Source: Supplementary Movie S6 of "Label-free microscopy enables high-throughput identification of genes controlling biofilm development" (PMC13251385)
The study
The authors use low-magnification brightfield time-lapse imaging, without stains or washing, to follow bacterial biofilms growing in microtiter wells, and use it to look for genes that affect biofilms in the human pathogen Streptococcus pneumoniae.

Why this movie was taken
It follows a clean deletion of lytB, made in strain D39Δcps, which lacks the capsule and is the parental strain for comparison (not shown here). LytB is an enzyme that cuts peptidoglycan in the cell wall and is needed for daughter cells to separate after division. Cultures are normally seeded at low density (about 1,000 cells/mL) in Columbia broth and grown without shaking at 37 °C. The movie is a single greyscale brightfield panel, with no fluorescent marker; regions that scatter more light, such as dense biofilm, look darker. It was taken with a 4x objective on a Cytation 5 plate reader, one frame every 30 min, with the printed clock running from 00:30 to 24:00 h. Scale bar 500 µm.

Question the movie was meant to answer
How does growth on the well bottom proceed over a day in cells lacking LytB, and how are the cells distributed across the field?

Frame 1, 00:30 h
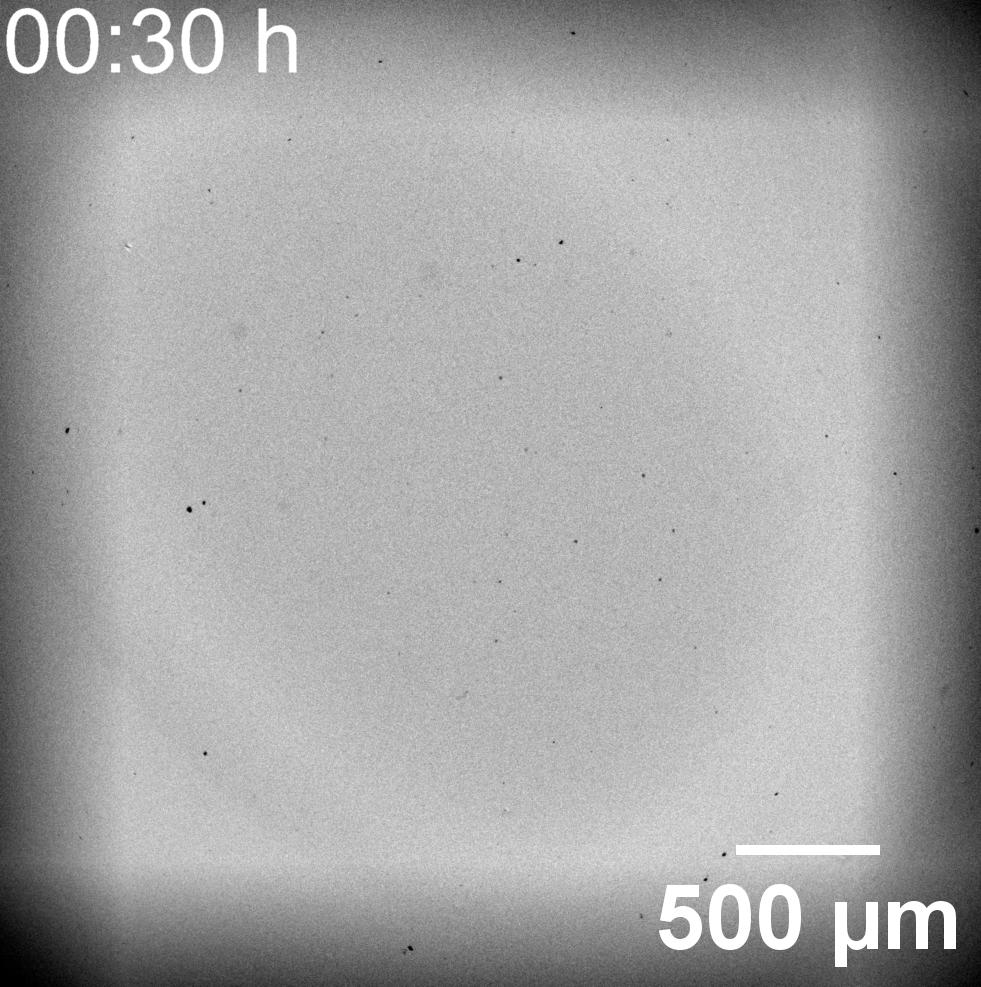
The system is a population of *Streptococcus pneumoniae*, non-motile ovococci that divide in successive parallel planes and so naturally form pairs or short chains. At each division the cells build septal peptidoglycan, which must then be cut to release the daughters. In other work, LytB, a choline-binding glucosaminidase held at the cell surface, makes the final cuts at the new poles, and cells without it stay linked in long chains. Without a capsule, the D39Δcps background exposes its surface, which generally favours attachment to surfaces and to other cells. The experiment asks how a lineage that cannot come apart colonises the well bottom: chained daughters should stay with their founder, so biomass might spread as extended chains or tangles rather than as dispersed cells.

At 30 minutes the culture has yet to build any visible biofilm. The well bottom is almost bare, with only scattered specks and no dense, light-scattering patches; the shaded borders are uneven illumination, not biomass. At the usual seeding density, only tens of founders would be expected over this area, and they have had time for about one division at most. A single coccus, about 1 µm across, is barely resolvable at 4x, so the specks could be settled chains or clumps, but many are probably debris.

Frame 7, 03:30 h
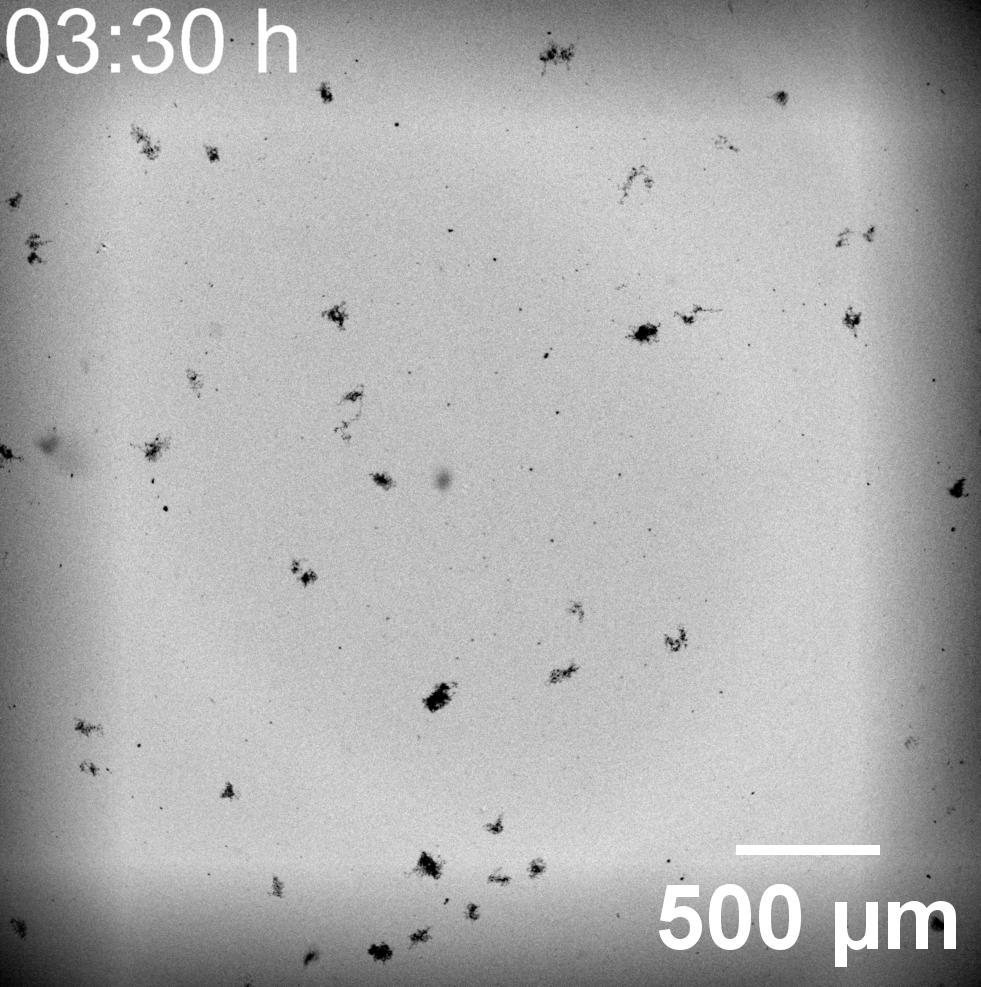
The *lytB* mutant is now colonising the well bottom as separate clonal-looking tangles, each growing where it sits. From about 01:00 h faint, thread-like wisps appear, and by 02:30 h many have thickened into dark clumps that hold their positions, the largest reaching roughly 100 µm by 03:30 h. Ragged edges and trailing strands, one linking neighbouring clumps, fit chains folding back on themselves as every cell along them divides, since uncut poles keep daughters attached. The ground between clumps stays largely bare, though dispersed single cells could go unseen.

At a typical doubling time near 30 minutes, one coccus would yield only about a hundred cells by now, too few for the largest clumps. Their founders were therefore probably chains already, which also explains unequal sizes, although clumping or later settling may contribute. Two blurred bodies at 03:30 h may be aggregates above the bottom. Most compact early specks did not grow, supporting debris.

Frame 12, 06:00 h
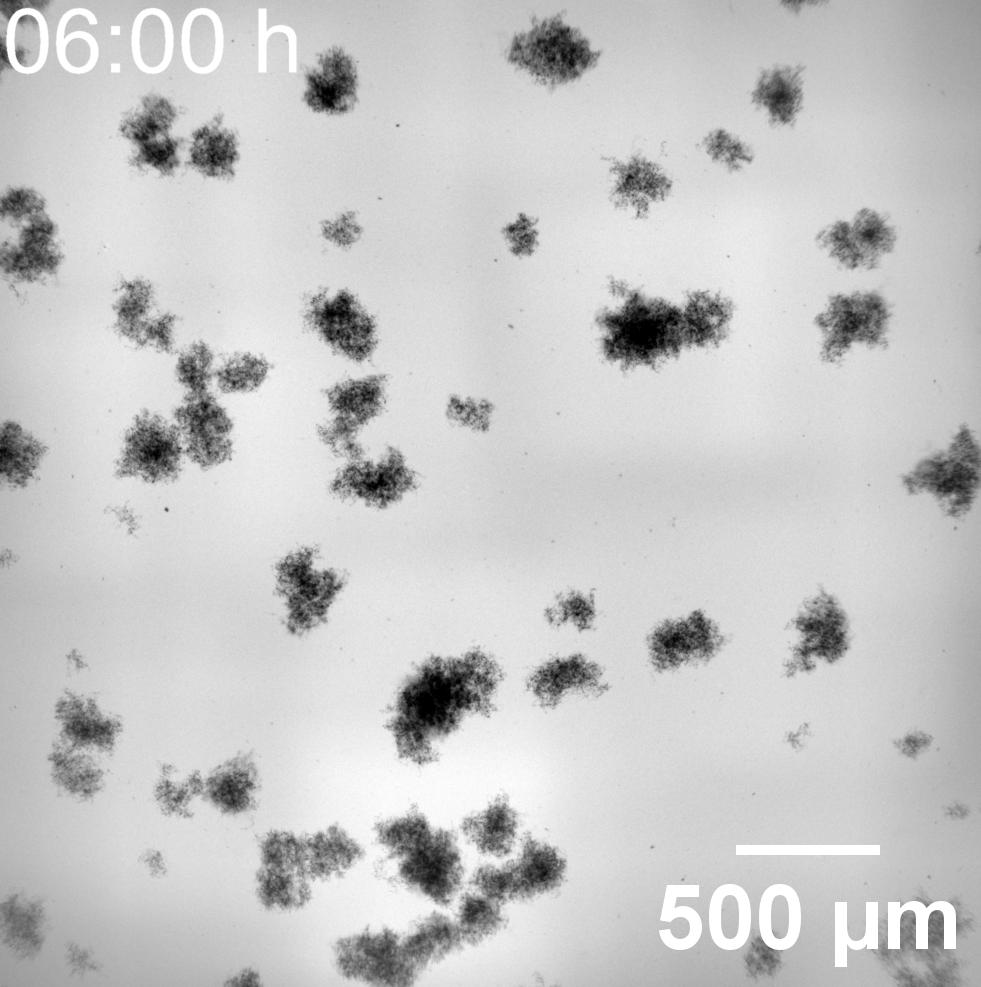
The *lytB* lineages are now growing exponentially as anchored microcolonies. Clumps keep their positions while most widen about threefold from 03:30 h, the smallest ones up to fivefold, so isolated colonies now measure roughly 110-240 µm and merged masses more. Diameter rises by a steady factor of about 1.3 every half hour, so the gain in micrometres keeps growing and is largest after 05:00 h. That suggests cells divide throughout each tangle and push outward, since growth confined to the rim would advance it at a steadier pace. Hair-like edges fit protruding chains that remain attached, although cell-surface adhesion could also hold the mass together. The biggest colonies develop the darkest cores, probably because chains stack into thicker layers; display contrast shifts, so darkness is best compared within a frame.

Neighbours now touch and merge into elongated masses, yet the surface between them stays largely clear, so little visible biomass is being seeded there by dispersal. New colonies do appear already formed between 04:00 and 05:00 h, and blurred bodies come and go, so chains or aggregates were probably still settling from the liquid. Late arrival therefore explains part of the size range.

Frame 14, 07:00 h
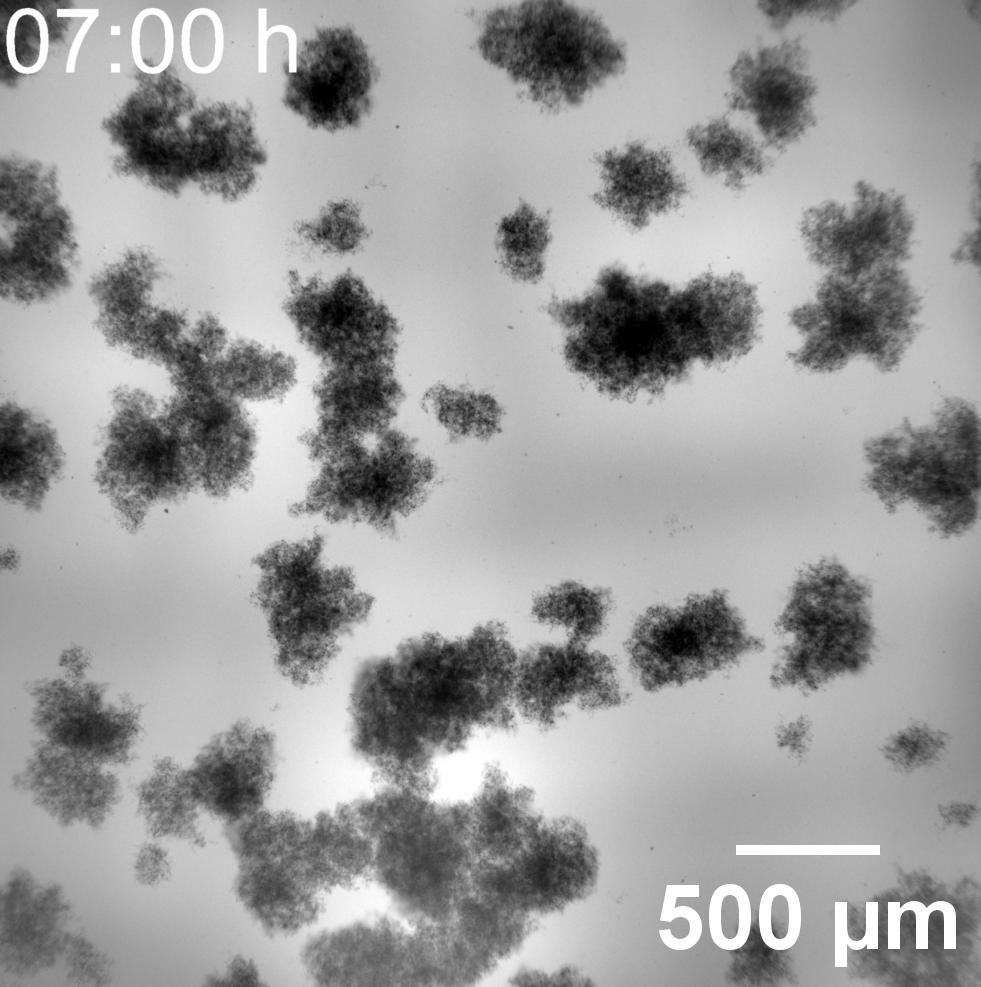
The *lytB* lineages are still growing exponentially. Their anchored microcolonies are now broad enough to fuse into a patchwork. Between 06:00 and 07:00 h, small and large isolated colonies alike widen about 1.6- to 1.75-fold, the same 1.3-fold per half hour as before, so the large ones gain more absolute width. That supports division throughout each tangle rather than only at its rim, and gives no sign yet that nutrients limit growth. The footprint nearly triples; if height rises in proportion, biomass grows four- to fivefold, a doubling time of roughly 25-30 minutes, compatible with fast pneumococcal growth.

Neighbours join where their expanding edges meet: the column of three closes up, the right-hand pair fuses, and the crowded group near the bottom of the field becomes one mass with open pockets. Centres barely shift, so outward growth, rather than migration, explains the fusions; interlocking chains or surface adhesion probably hold the contacts.

Ground between colonies remains mostly clear, arguing against widespread seeding. The general dimming could be suspended cells, but display scaling or illumination could equally produce it.

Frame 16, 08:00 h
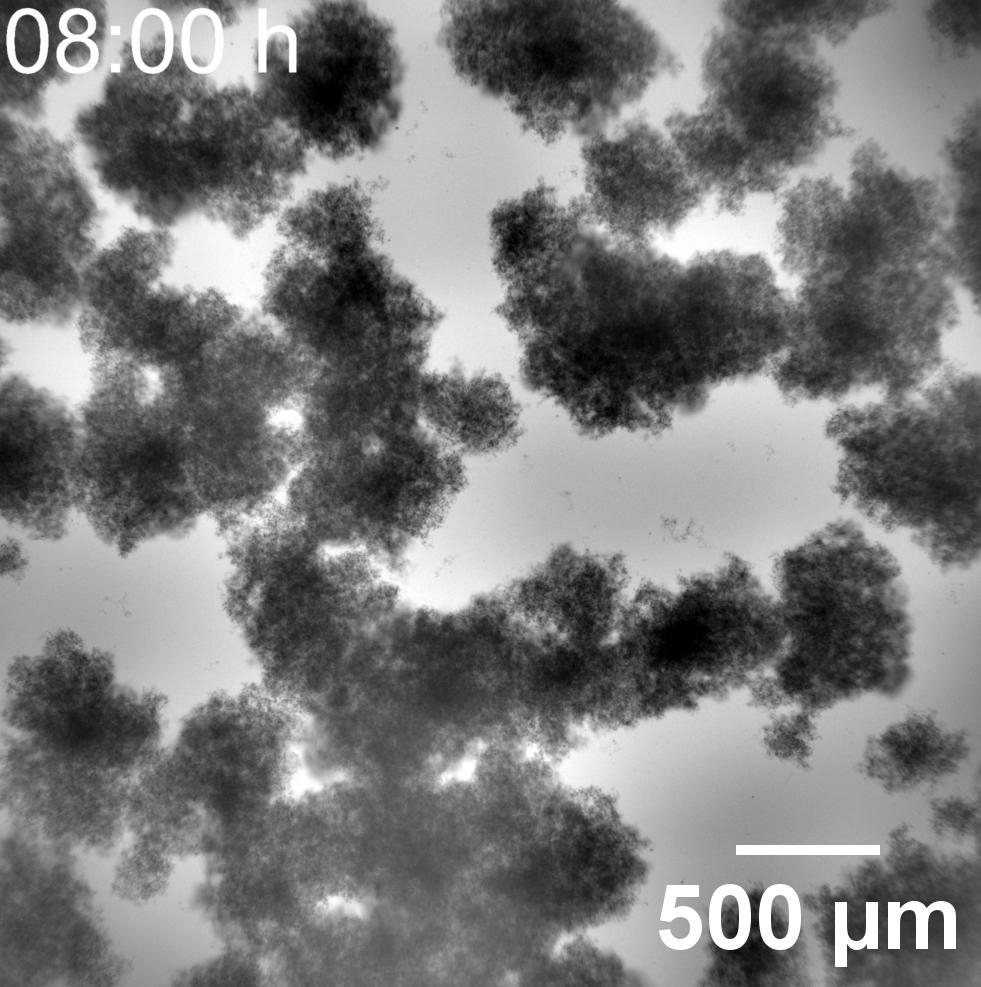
The *lytB* biofilm is changing from separate microcolonies into a connected network, still by growth of tangles that stay where they settled. Margins facing open ground advance about 30-35 µm per half hour, their fastest so far, and most colonies widen about 1.3- to 1.5-fold over the hour, so cells are still dividing briskly. The proportional gain is a little below the previous hour's, perhaps because neighbours now block one another or because growth is starting to slow. Biomass now covers roughly half the field. Contacts come before fusion: by 07:30 h the lower row is nearly continuous, and by 08:00 h it forms one band, joined to the lower mass. The central colony absorbs its small neighbour and meets the pair beside it.

Colonies also appear to be thickening: blurred lobes project from several margins, probably chains stacked above the focal plane and overhanging the bottom, although settled aggregates could look similar.

Sparse thread-like wisps now dot the open lanes. One, already faint at 07:00 h, becomes denser in place, fitting a late-founded chain that is growing. Some seeding therefore continues, by shed fragments or chains settling from the broth, but it adds little compared with expansion of established colonies.

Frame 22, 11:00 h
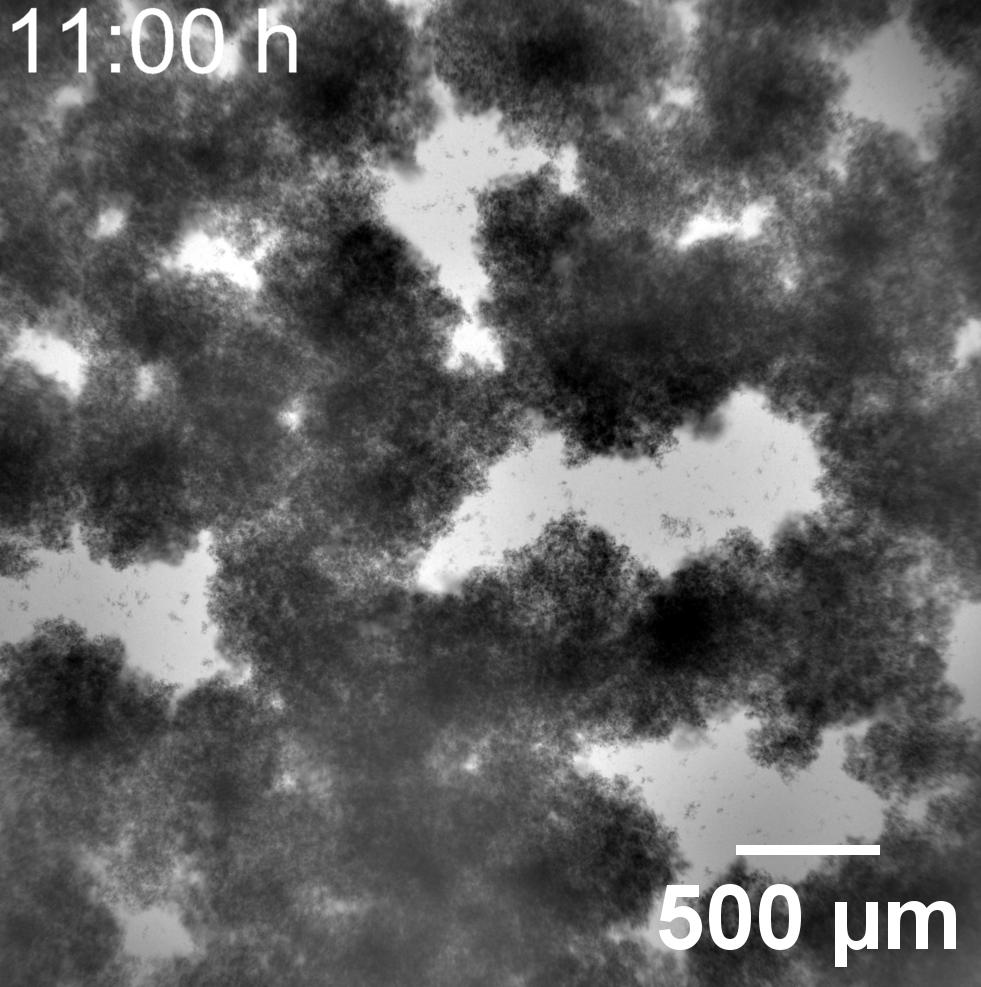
The *lytB* biofilm is leaving exponential growth and entering a stationary phase, and it brakes over about two hours rather than at once. Banks of the central lane advance about 27 µm in the half hour to 08:30 h, then 15, 10, 7 and 3 µm, and outlines stand still from about 10:30 h. The early step carries the small central colony into contact with its larger neighbour and leaves biomass over most of the field. Covered areas go on darkening slightly until about 11:00 h, so layers probably still thicken a little after outward spread fades.

Crowding alone cannot explain the arrest: margins facing open lanes stop although nothing blocks them, and the isolated wispy tangle in the central lane thickens until about 09:00 h and then barely grows. A well-wide limit is more likely. In other work, pneumococci ferment sugar mainly to lactate, so acidification or sugar depletion probably halts division.

Small specks roughly double in the central lane, probably short chains or fragments settling too late to found colonies. Established colonies keep their positions and show no obvious dispersal or lysis, so the lanes persist as a record of where founders landed.

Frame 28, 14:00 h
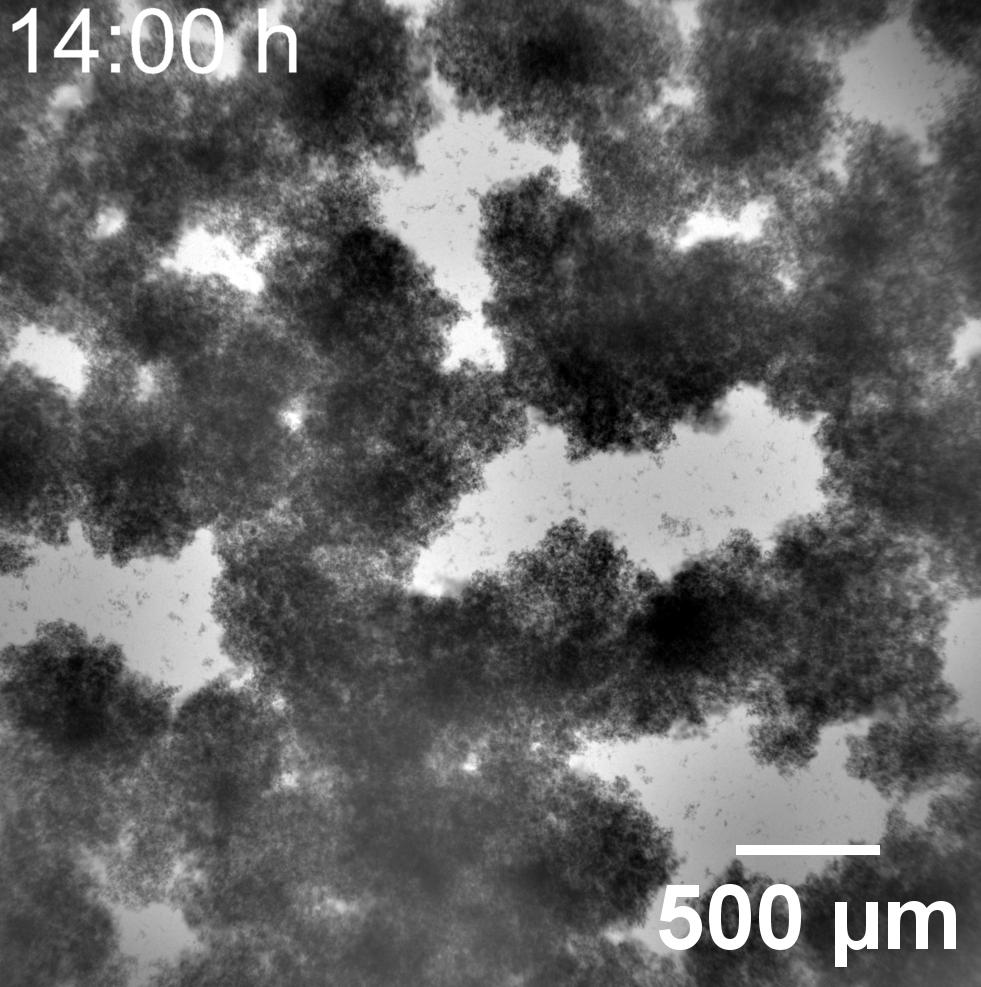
The *lytB* biofilm has stopped spreading and, from about 12:00 h, begins to draw in. Colony centres, fused contacts and the wispy tangle in the central lane keep their places, and margins facing open lanes fail to resume growth, which continues to favour a well-wide limit such as acid or spent sugar over local crowding.

The retreat is small but runs along nearly every margin: banks of the central and left-hand lanes move back by about 13 µm (mostly 5-20 µm), and the open lanes gain roughly a tenth of their area. Material behind the edge shifts inward too, by about 6 µm, and less with depth, so non-dividing tangles are probably compacting toward their cores rather than only losing their rims. Several blurred lobes overhanging the lanes shrink or fade, as raised chains settle or are shed. Specks on the bare bottom do not move, so stage drift does not explain it, and a simple focus change would not pull material inward.

In other work, stationary pneumococci often autolyse through LytA, an enzyme distinct from LytB [PMC12029793]. Here the dense cores do not visibly clear, so extensive lysis is not evident, although brightfield cannot show whether these cells remain alive.

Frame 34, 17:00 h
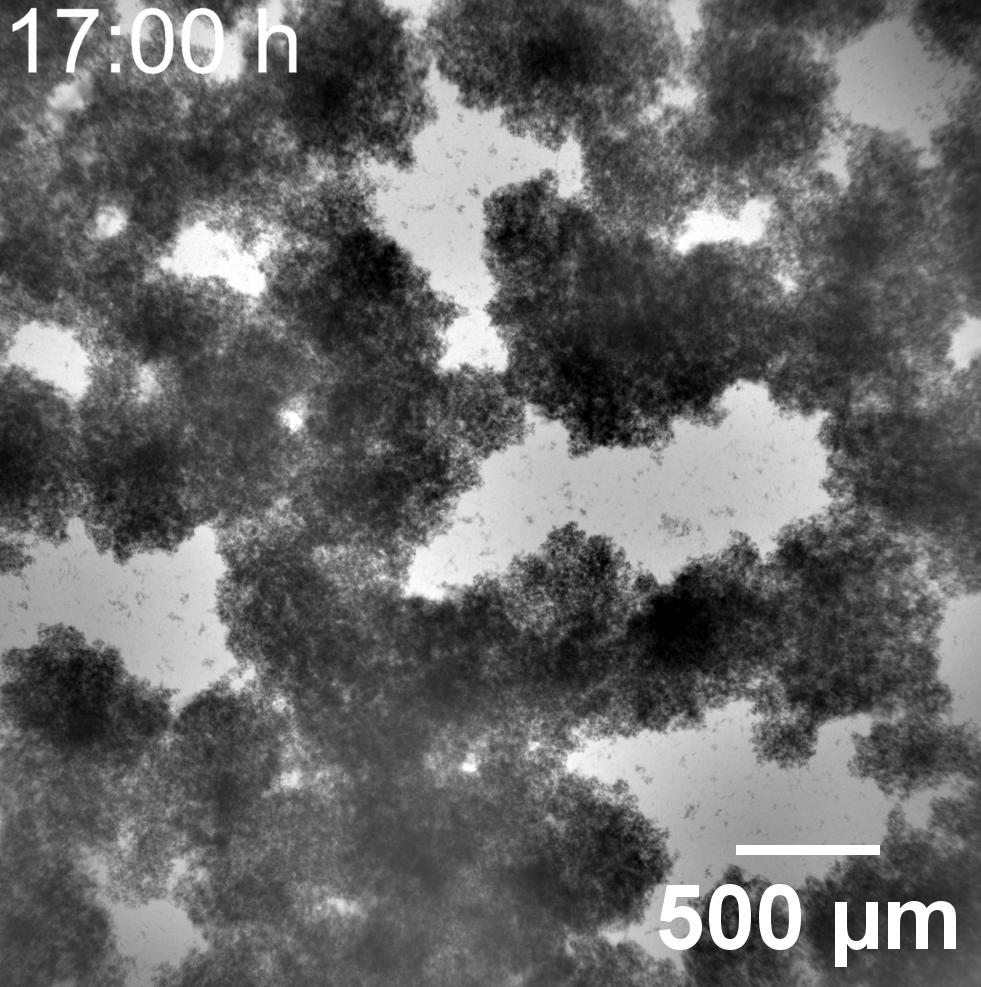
The *lytB* biofilm remains in stationary phase and is very slowly drawing in, with no renewed growth. Margins around several lanes retreat by about another 10-13 µm (mostly 5-20 µm), on opposite banks of the central lane and around the left-hand one, at the same pace as in the previous three hours, while the specks and wispy tangle on the bare bottom hold their places. That fixed reference argues against stage drift. Marginal lobes largely keep their shape as they shift inward, and material well behind the edge moves the same way by a few micrometres, which fits compaction of the whole tangle better than erosion of its rim: non-dividing chains probably settle and pack together while adhesion or entanglement holds them.

The last blurred lobes overhanging the central lane fade gradually, so raised chains have probably sunk into the mass, although some could have been shed. Dense cores show no broad clearing, but thinner areas lighten a little and resolve into a coarser mesh, so massive lysis remains unsupported while limited autolysis that weakens the tangle could contribute to the shrinkage. Lanes gain no obvious new colonies, so any released cells are not visibly founding growth.

